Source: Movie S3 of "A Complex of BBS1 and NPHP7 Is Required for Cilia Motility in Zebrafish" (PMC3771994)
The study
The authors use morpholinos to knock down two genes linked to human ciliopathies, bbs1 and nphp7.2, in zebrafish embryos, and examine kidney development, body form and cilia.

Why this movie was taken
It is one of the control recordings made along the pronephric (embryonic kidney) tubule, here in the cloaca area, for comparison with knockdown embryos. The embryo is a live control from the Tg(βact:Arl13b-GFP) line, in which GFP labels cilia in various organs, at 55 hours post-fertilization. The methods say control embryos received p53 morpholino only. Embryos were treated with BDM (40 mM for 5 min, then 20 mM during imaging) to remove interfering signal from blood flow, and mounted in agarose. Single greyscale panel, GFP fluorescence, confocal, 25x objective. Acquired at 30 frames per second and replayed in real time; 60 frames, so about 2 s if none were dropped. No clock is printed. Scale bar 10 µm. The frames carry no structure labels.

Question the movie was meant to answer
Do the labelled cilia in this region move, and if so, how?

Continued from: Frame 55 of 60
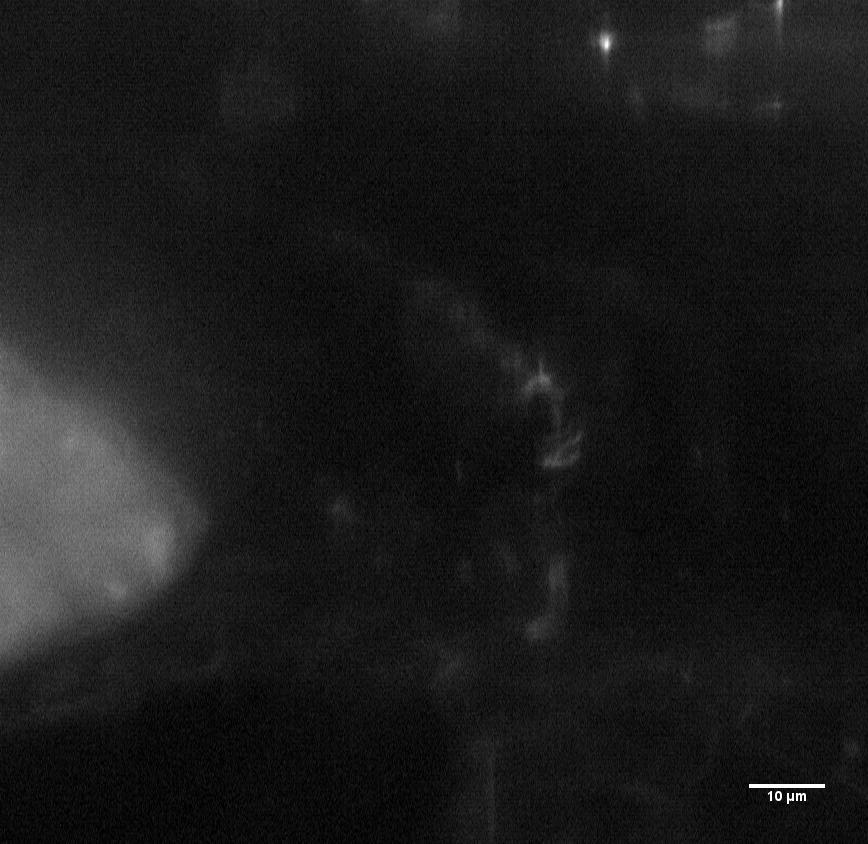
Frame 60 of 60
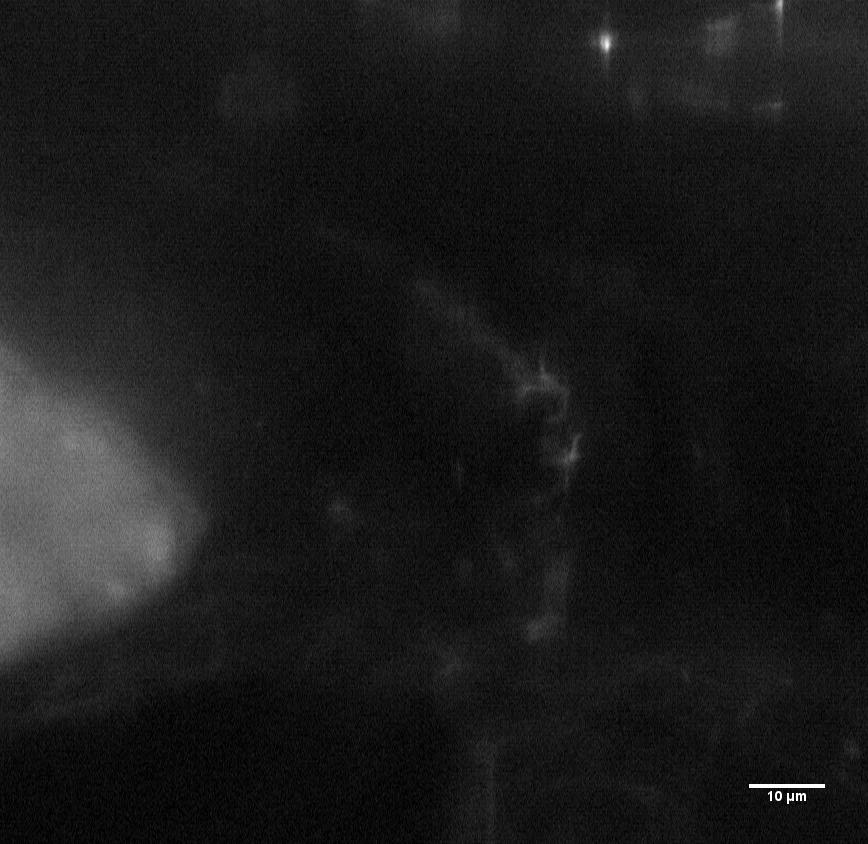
The cilia at the bend are still beating when the recording ends, and the pair just past it keeps trading positions. The stub shows below the crossing point at frames 56, 57 and 60, and is weak or missing at 55, 58 and 59, when a lower arm lies across the lumen, so the two are probably one cilium at different phases of its stroke. Spread arms recur at 55 and 59, and upright crossed shafts at 56 and 60, but one four-frame repeat proves little and the upstream cilia do not share it. The gap signal curls into a ring at 57, either one strong bend or two overlapping shafts. The strands nearest the cloaca bow toward the yolk side by up to about 0.45 µm at frame 58 and have only partly recovered by 60.

In this control, then, several labelled cilia move by rapid, repeated bending from anchored bases, consistent with dynein-driven beating. Taken over all frames, the upper cilium past the bend repeats most strongly near 13 Hz and the gap cilium near 9 Hz; because 30 frames per second folds faster rhythms down, 17 and 21 Hz would look the same and lie closer to the published 20 Hz. Stroke direction and fluid flow remain unmeasured, and the slower bending nearest the cloaca may be active or passive.

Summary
The pronephric duct carries filtrate to the cloaca, and motile cilia in its lumen are known from other zebrafish work to help propel that fluid. Arl13b-GFP marks the ciliary membrane, so changes in the signal's shape report bending. In this control, cilia at the bend of the terminal duct changed shape within the first 33 ms and were still doing so at about 2 s. Just past the bend, two cilia with bases about 3 µm apart on the outer side probably beat side by side: the upper one kept its outer end in place while the rest went through shafts, folds and oblique arms, and the lower one swung between pointing toward the cloaca (the "stub") and lying across the lumen. Upstream cilia passed between strands, peaks and arches, a fainter cilium in the gap also moved, and the out-of-focus streak farther upstream flickered. Anchored basal bodies and dynein-driven axonemal bending would explain this. Nearest the cloaca, a pair of strands bowed from side to side more slowly, by up to about 0.5 µm each way, while its hooked tip stayed still. The yolk extension and a rod outside the duct stayed still, arguing against drift or muscle twitching.

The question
Yes, the labelled cilia move, by rapid, repeated bending from apparently fixed bases, consistent with active beating. The movie answers whether they move clearly, but how only partly. Frames 1 and 2 show the change within one interval; frames 1, 7, 31, 47 and 60 show different shapes sharing one anchored end; frames 33, 48 and 55 show two cilia with separate bases. Shapes recur imperfectly, but over the whole record the upper cilium past the bend and the upstream streak repeat most strongly near 13 Hz, and the gap cilium near 9 Hz. At 30 frames per second these could equally be 17 and 21 Hz, closer to published rates, or faster, so true frequency, stroke direction and waveform remain unread. Fluid flow is not visible. The movie alone says nothing about knockdown.

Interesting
First, two cilia are enough to explain the shapes past the bend, including frames 7 and 23, where the stub accompanies arms across the lumen. They could come from one multiciliated cell or from neighbours; in other work the distal duct mixes multiciliated and single-cilium cells (PMC1781496). Confidence is moderate; membrane and basal-body labels with volume imaging would tell.

Second, neighbouring cilia within about 10 µm show different apparent rates and no shared phase, so beating here may be only loosely coordinated. Confidence is low because of aliasing; imaging at several hundred frames per second, with tracer beads for flow, would test it.

Third, the strands nearest the cloaca, about 15 to 20 µm beyond the beating cilia, do move, but each bow lasts several frames and the pattern varies at roughly 2 Hz. They may be cilia or labelled duct wall deflected by fluid, slowly bending cilia, a beat near 30 Hz made to look slow by sampling, or a residual heart pulse, although the still tissue around them argues against the last. In fixed 48 hpf embryos cilia tufts line the distal duct but not the cloaca (PMC1781496), which favours passive bending at the outlet. Confidence is low; faster imaging with dynein-arm staining and flow beads would separate these.

